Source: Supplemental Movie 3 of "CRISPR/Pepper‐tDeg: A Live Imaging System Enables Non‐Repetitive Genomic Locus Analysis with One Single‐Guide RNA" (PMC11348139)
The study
The authors build a system to make chosen DNA sequences visible in living human cells. Nuclease-dead Cas9 and a guide RNA bind the target, and RNA loops on the guide recruit fluorescent proteins.

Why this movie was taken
It is part of a two-colour experiment in living HEK293T cells, with telomeres and centromeres labelled in the same cells. This movie is the telomere channel: a telomere guide RNA with MS2 loops recruits the blue fluorescent protein MCP-BFP, shown here in grey. The centromere channel (mNeonGreen) is a separate movie. Single panel; dashed circles mark individual telomeres chosen for tracking. 60 frames. The printed clock runs 0 to 59 sec, but the paper states 3.313 s per frame (about 199 s in all), so the clock may simply count frames. Scale bar 5 µm.

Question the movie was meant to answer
How do individual labelled telomeres move in a living cell over time?

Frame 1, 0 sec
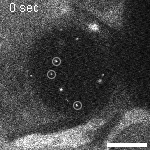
Telomeres, the TTAGGG-repeat ends of chromosomes, are being made visible inside a living HEK293T nucleus. Because the repeat is tandem, a single guide RNA can seat many dCas9 molecules on one chromosome end. The MS2 loops on each guide then gather MCP-BFP into a spot bright enough to follow. In other human cells, telomeres sit in chromatin that jiggles constantly, driven by thermal and ATP-dependent forces, but the chromosome polymer, shelterin-bound neighbours and sometimes the lamina hold them to small territories. The experiment asks how far each end wanders and whether neighbours move independently.

The cell appears to be in interphase. Its roughly 10 µm nucleus stays darker than the surrounding cytoplasm, suggesting an intact envelope and little free MCP-BFP inside, although some of the cytoplasmic signal may be autofluorescence. About eight compact puncta are scattered through the nucleus, some near its edge and two close together. HEK293T cells carry well over 100 telomeres, so most are probably out of focus or too weakly labelled. The unequal brightness probably reflects repeat length, guide occupancy or depth. Of the three tracked telomeres, two lie under 2 µm apart and the third is several micrometres away. The large bright patch beyond the nuclear edge is probably not a telomere. Motion cannot be judged yet.

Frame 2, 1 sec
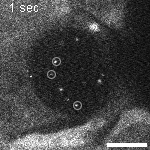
The telomeres are jostling in place rather than travelling, as expected for chromosome ends tethered within chromatin. The upper tracked telomere makes the clearest step, roughly 0.1 to 0.15 µm, while the lowest tracked one shifts by about half that and the bright unmarked telomere between them barely moves. A telomere near the nuclear edge shifts slightly in much the same direction as the upper tracked one, so a little nuclear drift or rotation may contribute. The unequal steps still suggest local chromatin motion, probably thermal and ATP-driven fluctuations, although the smallest are close to localization error. If the paper's frame interval is right, these steps took about 3.3 s.

The middle tracked telomere dims, as does the fainter member of the close pair. Slight movement out of focus or noise is likelier than loss of dCas9 or MCP-BFP. The nuclear outline is essentially unchanged, and one interval cannot yet show confinement.

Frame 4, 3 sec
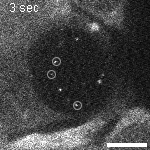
The telomeres keep fluctuating around fixed positions, and the upper tracked one gives a first hint of restraint: it steps under 0.1 µm, then returns to almost where it began. That reversal fits a chromosome end pulled back by its chromatin polymer, though at this size localization error could produce it too. The lowest tracked telomere shifts only about 0.05 µm. The bright unmarked telomere, nearly still before, now moves roughly 0.1 µm, mostly in the second step, while others hold place. Such unequal timing favours local chromatin motion over whole-nucleus drift.

The middle tracked telomere stays dim but remains detectable in place, which argues against complete loss of its label. A faint punctum near the lowest tracked telomere nearly fades out, probably as it leaves focus. The sharp punctum at the nuclear margin disappears within one frame, too abruptly for gradual bleaching; it may have left the focal plane, or been a mobile cytoplasmic particle or noise instead of a telomere.

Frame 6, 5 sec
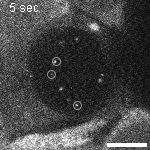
The telomeres are moving relative to one another, which is the clearest evidence so far for local chromatin motion over whole-nucleus drift. The close pair narrows from about 0.9 to 0.75 µm, mostly in the first step, as its members shift in different directions. The bright unmarked telomere moves about 0.15 µm overall, while the upper and lowest tracked telomeres shift only about 0.05 µm, near localization error. These differences probably reflect how tightly local chromatin, or contacts with nuclear structures, hold each end. The pair's approach is too brief to suggest association.

The brighter member of the pair, the unmarked telomere and the one near the upper nuclear edge soften or dim, while the lowest tracked telomere stays sharp. Axial movement or slight focus drift at different depths is likelier than label loss. The middle tracked telomere persists dimly in place, and the faint punctum near the lowest tracked one is again visible. A punctum also sharpens at the nuclear margin beside the middle tracked telomere, but its identity remains uncertain.

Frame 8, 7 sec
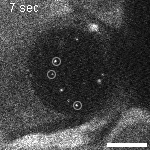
The close telomere pair re-opens, so its earlier approach now looks like a passing chromatin fluctuation and not an association. The members drift apart over both steps, from about 0.75 to 0.9 µm, close to their separation before the approach. Such reversal is expected for chromosome ends held on elastic chromatin, though one in-and-out excursion does not prove confinement.

The unmarked telomere moves about 0.15 µm toward the lower nuclear edge, more in the second step. The faint punctum below it appears to shift the same way, but the lowest tracked telomere just beyond barely moves. Chromatin in other cells can move coherently over about a micrometre; here that is only a guess, since the punctum is poorly localized. The upper and middle tracked telomeres shift only about 0.1 µm.

The unmarked telomere and the one near the upper nuclear edge regain sharpness, supporting axial movement or focus change over label loss. The punctum at the nuclear margin dims again, so its identity stays unresolved.

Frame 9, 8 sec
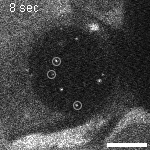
The telomeres keep fluctuating within small territories, and the unmarked telomere now reverses part of its last excursion. It moves back by just under 0.1 µm from the lower nuclear edge, as expected if elastic chromatin restrains it, though one small reversal is weak evidence for confinement.

The upper tracked telomere makes the largest step, about 0.1 to 0.15 µm toward the nuclear interior. The middle one, still dim, shifts roughly the same way by less than 0.1 µm. Neighbouring chromatin may be moving together, or slight nuclear drift may contribute, but the telomere near the upper edge moves in a different direction, so drift alone does not fit.

The close pair holds its separation near 0.9 µm, further evidence that the earlier approach was transient. The faint punctum near the lowest tracked telomere disappears again, and that telomere dims slightly while barely moving. Axial motion or noise probably explains both, since other telomeres stay bright, arguing against general bleaching.

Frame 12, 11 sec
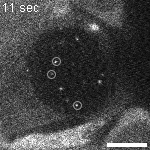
The telomeres still fluctuate locally, with much of the motion coming as a brief step after near-stillness. The upper tracked telomere moves little for two intervals, then steps just over 0.1 µm, partly undoing its last inward excursion. This is the kind of reversal expected of an elastic chromatin tether, but it does not prove confinement. In that same step the unmarked telomere moves about 0.15 µm, mostly away from the lower nuclear edge, while the lowest tracked telomere shifts by only about half that, in another direction. Their different directions and sizes argue against simple drift.

The close pair stays about 0.8 to 0.95 µm apart. Its brighter member briefly elongates and the telomere near the upper edge briefly smears before both become compact again, probably from motion during image capture or noise.

A punctum at the nuclear margin stays at nearly one position throughout, with a second visible nearby until the last step. That persistence weakens the earlier reading of noise or a freely moving particle and makes a peripheral telomere more plausible, though unconfirmed. The faint punctum near the lowest tracked telomere reappears, again favouring movement through focus over label loss.

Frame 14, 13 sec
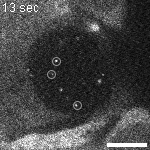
The telomeres again move separately, and the unmarked one gives a further hint of restraint: it steps about 0.15 µm toward the lower nuclear edge, undoing its previous excursion, then barely moves. Repeated reversals suit a chromosome end on an elastic chromatin tether, though these are only a few steps. The lowest tracked telomere shifts up to 0.1 µm in the same interval, whereas the upper tracked one waits, then moves about 0.15 µm. This staggered timing is hard to explain by nuclear drift alone. The close pair stays about 0.9 µm apart.

The middle tracked telomere nearly fades, then returns as a faint compact spot, so its label still persists. The telomere near the upper edge dims as the upper tracked one brightens, favouring axial movement or a small focus change over general bleaching. The second nuclear-margin punctum reappears beside the first; their recurrence makes peripheral telomeres more plausible, though still unconfirmed.

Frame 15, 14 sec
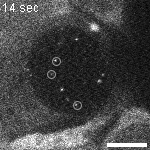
The telomeres again step separately, in directions that no simple shift of the nucleus would give. The upper tracked telomere moves just over 0.1 µm toward the nearby nuclear margin, while the unmarked one moves about 0.1 µm the other way, toward the interior. The dim middle tracked telomere may follow the upper one by less than 0.1 µm, but it is near detection. The one near the upper edge appears to move almost 0.2 µm, yet on a clearly different heading and from a blurred starting position, so the three do not make a convincing case for chromatin moving together. Nuclear rotation could give opposed steps, but it should also displace the close pair, which stays put about 0.9 µm apart. The lowest tracked telomere shifts only about 0.07 µm. Independent local jitter therefore fits best.

The telomere near the upper edge sharpens and the faint punctum near the lowest tracked one strengthens, while the upper and lowest tracked telomeres dim. These opposite changes again favour movement through focus over general bleaching. Both nuclear-margin puncta persist faintly.

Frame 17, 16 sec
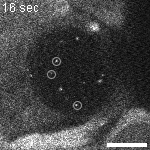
The telomeres keep jittering locally, and the upper tracked one again shows signs of restraint: it steps about 0.15 µm back toward the interior, undoing its last move, then shifts only about 0.06 µm. Another reversal fits elastic chromatin pulling on a chromosome end. The neighbour near the upper edge instead moves just over 0.1 µm closer to that edge, so these two ends are still not moving together. The unmarked telomere moves just over 0.1 µm one way, then about 0.15 µm in another direction. The lowest tracked one also steps just under 0.1 µm before it stills, so even the quieter ends are not immobile, though local constraint probably differs between ends.

The close pair narrows slightly, to about 0.8 µm, within its earlier range. Both members dim together and partly recover, while the faint punctum near the lowest tracked telomere sharpens and then fades. A faint interior punctum also becomes distinct, probably a telomere entering focus. These reversible changes favour axial movement over label loss, though the middle tracked telomere is again barely detectable.

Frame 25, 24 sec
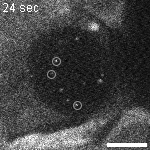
The telomeres look increasingly confined. This interval is longer than most before it, about 26 s if the paper's frame rate is right, yet every clearly resolved telomere ends within roughly 0.1 µm of its start, no farther than it often moves in a single step. Free diffusion should have carried them farther, so chromatin elasticity and crowding are probably pulling them back.

The upper tracked telomere shows this best: it swings about 0.2 µm toward the nearby nuclear margin, nearly all in the one step to 19 sec, then returns almost to its start. The lowest tracked one ends only about 0.05 µm away. The unmarked telomere moves back and forth by about 0.1 µm between frames and ends just under 0.1 µm from its start, so it gives no sign of steady travel. The close pair varies between about 0.75 and 0.9 µm.

The unmarked telomere brightens by 22 sec and fades by 24 sec, while the faint punctum near the lowest tracked one becomes distinct, favouring axial movement over bleaching. The middle tracked telomere flickers near detection. The nuclear-margin puncta persist faintly in place, which further supports peripheral telomeres.

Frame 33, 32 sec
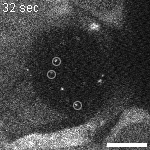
Confinement still holds over roughly another 26 s, if the paper's frame rate is right: every clearly resolved telomere ends within about 0.2 µm of where it began. The amount of freedom within those limits is not fixed for each end. The lowest tracked telomere, usually among the stillest, shifts just under 0.1 µm, mostly late. The unmarked one wanders about 0.15 µm sideways by 30 sec, then moves just over 0.1 µm away from the lower nuclear edge in the final step, which still awaits a reversal. The telomere near the upper edge moves up to 0.15 µm along that edge in the last two steps, although it is blurred by then. In the companion movie of the same cell, a labelled centromere at the same place shifts the same way around this time, so the chromosome end and nearby chromatin probably move as one local region. The upper tracked telomere ends close to its start but briefly elongated, through motion during capture, noise or, less likely, separating sister telomeres. The close pair stays about 0.8 µm apart.

The unmarked telomere sharpens abruptly by 25 sec and stays bright, so its earlier fading was not bleaching and axial movement fits better. The one near the upper edge blurs only at the end, while a nuclear-margin punctum becomes compact near its old position, strengthening the case for a peripheral telomere.

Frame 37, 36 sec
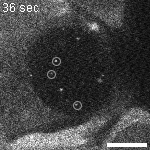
The unmarked telomere now makes the reversal the last note was waiting for. Its late step toward the interior is largely undone by small moves totalling 0.1 to 0.15 µm back toward the lower nuclear edge. Elastic pull from the chromatin polymer is the likeliest cause, though random jitter could also reverse one step. The upper and lowest tracked telomeres end within about 0.05 µm of their starts, and the close pair stays about 0.75 µm apart, so confinement continues.

The upper tracked telomere is compact again within one interval. Its brief elongation was therefore probably motion during capture or noise, not separating sister telomeres.

The brighter member of the pair blurs at the end, just as the telomere near the upper edge sharpens. The nuclear border beside the unmarked telomere also looks crisper, so a slight focus or nuclear shift is likelier than bleaching. The two nuclear-margin puncta brighten at different times in fixed places, fitting two separate peripheral telomeres better than one moving particle.

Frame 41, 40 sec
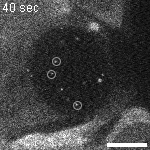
The telomeres stay confined over about 13 s, if the paper's frame rate is right. Every clearly resolved one ends within roughly 0.15 µm of its start. The upper tracked telomere holds nearly still, then shifts about 0.1 µm in the later intervals. The unmarked one wanders back and forth by about 0.1 µm without progress, as expected for a chromosome end on elastic chromatin. The close pair remains about 0.75 to 0.8 µm apart.

The middle tracked telomere, near detection for most of the interval, returns as a distinct compact spot at the end, confirming that its label persists. The brighter pair member also becomes sharp and bright, whereas the upper tracked telomere and the one near the upper edge dim. These opposite changes favour axial chromatin motion or a slight focus or nuclear shift over bleaching.

Both nuclear-margin puncta are now visible together, about 0.8 µm apart, so they are two separate objects, probably peripheral telomeres.

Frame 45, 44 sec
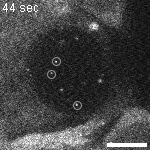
Confinement holds, and even the usually quieter ends make brief excursions. The upper tracked telomere swings almost 0.2 µm toward the upper nuclear edge by 42 sec and is back by 43 sec, ending under 0.1 µm from its start, a full out-and-back within a few intervals. The lowest tracked telomere stays within 0.1 µm while becoming sharper. The unmarked telomere swings about 0.15 µm by 43 sec, when it is blurred and poorly localized, then comes roughly halfway back. Elastic chromatin would produce both returns. The middle tracked telomere shifts about 0.1 µm, and the close pair stays about 0.75 to 0.85 µm apart.

The faint punctum near the lowest tracked telomere may be looser: it becomes distinct, appears to jump 0.3 to 0.4 µm between 41 and 42 sec, then shifts back and fades. It is poorly localized, however, and two telomeres alternately entering focus could look the same.

The upper tracked telomere brightens while the unmarked one fades and recovers, favouring axial movement over bleaching. The bright pair member's brief elongation, gone by the next frame, is probably motion during capture or noise.

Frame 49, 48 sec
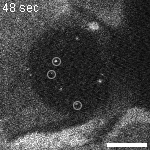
Confinement continues for roughly another 13 s, if the paper's frame rate is right, with the unmarked telomere the most mobile. It shifts about 0.15 µm toward the lower nuclear edge as it blurs, returns sharply focused by 46 sec, then creeps just over 0.1 µm the opposite way. Losing and regaining focus along with position suggests chromatin jitter in three dimensions, with the polymer probably pulling the chromosome end back. The upper tracked telomere ends within 0.1 µm of its start, and the close pair stays about 0.75 to 0.9 µm apart while its fainter member becomes distinct at 47 sec.

The lowest tracked telomere, among the sharpest at 44 sec, elongates at 47 sec and by 48 sec has dimmed to roughly half its brightness, about 0.1 to 0.15 µm from its usual place toward the interior. A small move out of focus is likely, since the upper tracked telomere stays bright. Photon noise alone makes such a spot flicker, and local label loss is possible until it recovers. Both nuclear-margin puncta are again visible about 0.8 µm apart, as expected for separate, anchored peripheral telomeres.

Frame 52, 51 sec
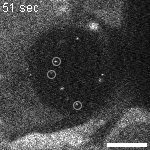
The lowest tracked telomere partly regains its MCP-BFP signal by 49 sec, within about 0.1 µm of where it dimmed, and stays visible. This bears on the last note's open question: axial movement, a small focus change or noise explains the dimming better than lasting label loss. The close pair swaps prominence by 51 sec, its fainter member becoming sharp as the brighter one dims and appears split. Neighbours under 1 µm apart probably move separately in depth; the brief split could be motion during capture, noise or, less likely, separated sister telomeres. Their separation narrows from almost 0.9 to about 0.75 µm, still within its earlier range.

Lateral confinement continues over roughly 10 s, if the paper's frame rate is right. The upper tracked telomere ends under 0.1 µm from its start. The unmarked one shifts another 0.1 to 0.15 µm toward the interior, mostly late, extending its previous creep. Slow regional chromatin movement may be carrying it, unless it reverses again. The middle tracked telomere remains barely detectable.

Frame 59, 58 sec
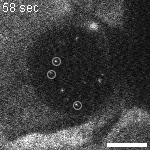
The unmarked telomere reverses its inward creep, which weakens the last note's idea that slow regional chromatin movement was carrying it. It swings back and forth by about 0.1 to 0.2 µm, once returning to its innermost position near 54 sec, and ends about 0.2 µm closer to the lower nuclear edge. It blurs and sharpens along the way. This fits a chromosome end buffeted in three dimensions and probably pulled back by elastic chromatin. The upper tracked telomere also swings by more than 0.1 µm around 54 to 55 sec, yet ends only about 0.05 µm from its start, and the lowest tracked one just under 0.1 µm, over roughly 23 s if the paper's frame rate is right. Nuclear drift alone therefore cannot explain the larger swings.

The close pair stays about 0.8 to 0.85 µm apart, and its members are about equally prominent again by 53 sec. The brighter one is compact again, making motion or noise likelier than separated sister telomeres as the cause of its brief split. The telomere near the upper edge dims and elongates as the upper tracked one stays bright, again favouring axial movement over general bleaching.

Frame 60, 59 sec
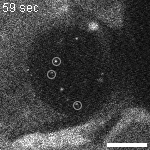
The unmarked telomere reverses again, stepping about 0.15 µm back toward the interior after its late excursion toward the lower nuclear edge. As the movie ends, it is still oscillating rather than travelling. The lowest tracked telomere and the fainter pair member also move 0.05 to 0.1 µm away from the lower edge, while the upper tracked telomere and its neighbour near the upper edge stay put. The brighter pair member seems to follow, keeping the 0.8 µm separation, but it has broken up and is poorly localized. A shared regional chromatin movement or slight nuclear deformation could explain this better than uniform drift, but one interval may align by chance.

The lowest tracked telomere and the brighter pair member dim, while the upper-edge telomere becomes compact again and both nuclear-margin puncta are visible about 0.8 µm apart. These opposite changes favour axial movement, focus change or noise for the single-frame flicker, although most of the brighter telomeres have also dimmed gradually, by roughly 10 to 40%, which slow focus drift or bleaching could cause.

Across the movie, the resolved telomeres remain in small territories with different mobility, consistent with chromatin tethering. A slow shift of about 0.1 µm toward the upper nuclear edge is shared with neighbouring cells and so is mostly sample drift. The observation, about 195 s at the paper's frame interval, cannot exclude slower wandering.

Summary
Many dCas9–guide complexes occupy the tandem TTAGGG repeats at one chromosome end, and their MS2 loops gather MCP-BFP into a trackable spot. About eight such spots, presumed telomeres, are visible in one apparently interphase HEK293T nucleus (0 sec); most of the cell's telomeres are probably out of focus or too weakly labelled. Throughout, the resolved telomeres jitter in steps from localization error to about 0.2 µm, then often reverse. The close pair narrows to about 0.75 µm at 5 sec and re-opens by 7 sec. The upper tracked telomere swings out by 19 sec and again at 42 sec, returning each time. The lowest tracked one dims to about half at 48 sec and partly recovers by 49 sec, so its label was not permanently lost. The unmarked telomere is still oscillating at 59 sec. A slow shift of about 0.1 µm is shared with neighbouring cells, so it is mostly sample drift. Thermal and ATP-driven forces probably drive the jitter, while chromatin elasticity probably restrains it. The printed clock almost certainly counts frames: the centromere movie of the same cell labels its 60 frames 0 to 195 sec.

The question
The movie answers this largely for one nucleus. The resolved telomeres fluctuate locally without sustained travel. The upper tracked and unmarked telomeres finish within about 0.1 µm of their starting positions (compare 0, 16, 44 and 59 sec), although both move farther in between. After drift correction, each stays within roughly 0.05 to 0.09 µm (rms) of its mean position. Most displacement is already reached in one 3.3 s interval: for the upper tracked telomere the mean squared displacement rises only from about 0.009 to 0.012 µm² between 3 and 66 s. This is flatter than the subdiffusion (exponent near 0.5) reported for HEK293T telomeres (PMC6225728), partly because localization error and fast unresolved jitter raise the shortest-interval value. Unequal, differently directed moves at 5, 14 and 58 sec argue against nuclear drift alone. Caution is needed over single steps: simulated static spots give about 0.03–0.04 µm of apparent step, and in the authors' other cell, with telomeres filmed in two colours, slow positions mostly agree between colours but single-frame steps do not. The middle tracked telomere is often near detection, depth is not measured, slower wandering remains possible, and one nucleus cannot represent the population.

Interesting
1. Several presumed telomeres coincide with centromere foci in the companion movie: the middle tracked, upper-edge and faint interior ones lie within about 0.15 µm, the lowest tracked one within 0.3 µm. Only about 2% of the nuclear area lies that close to the brighter foci. The upper-edge telomere and its centromere also shift together slowly (around 32–35 sec). They might be the short arms of acrocentric chromosomes. Channel bleed-through is unlikely, since another bright centromere focus has no telomere spot. Confidence: moderate for coincidence, low for the cause. Test: TRF1 and CENP-A co-labelling in 3D, with acrocentric chromosome probes.

2. Mobility seems to differ between ends: the unmarked and upper tracked telomeres step about 0.09–0.10 µm (rms), while the lowest tracked one and the close pair step about 0.055–0.07 µm. Local tethering or compaction might differ; in mouse fibroblasts, losing lamin A frees telomeres (PMC4560783). Confidence: moderate for the difference, low for the cause. Test: drift-corrected 3D tracking across many cells, with fixed-cell error controls and ATP depletion.

3. Two faint puncta at the nuclear margin recur in fixed places about 0.8 µm apart (for example 40, 48 and 59 sec), clear in the time average but near noise in single frames. They could be lamina-anchored telomeres, static cytoplasmic granules or guide-RNA accumulations, since MS2-tagged guides can make foci without a target in HEK293T cells (PMC5863892). Confidence in telomere identity: low. Test: lamin B1 and TRF1 co-labelling with 3D imaging, and guides without dCas9 or without a target.

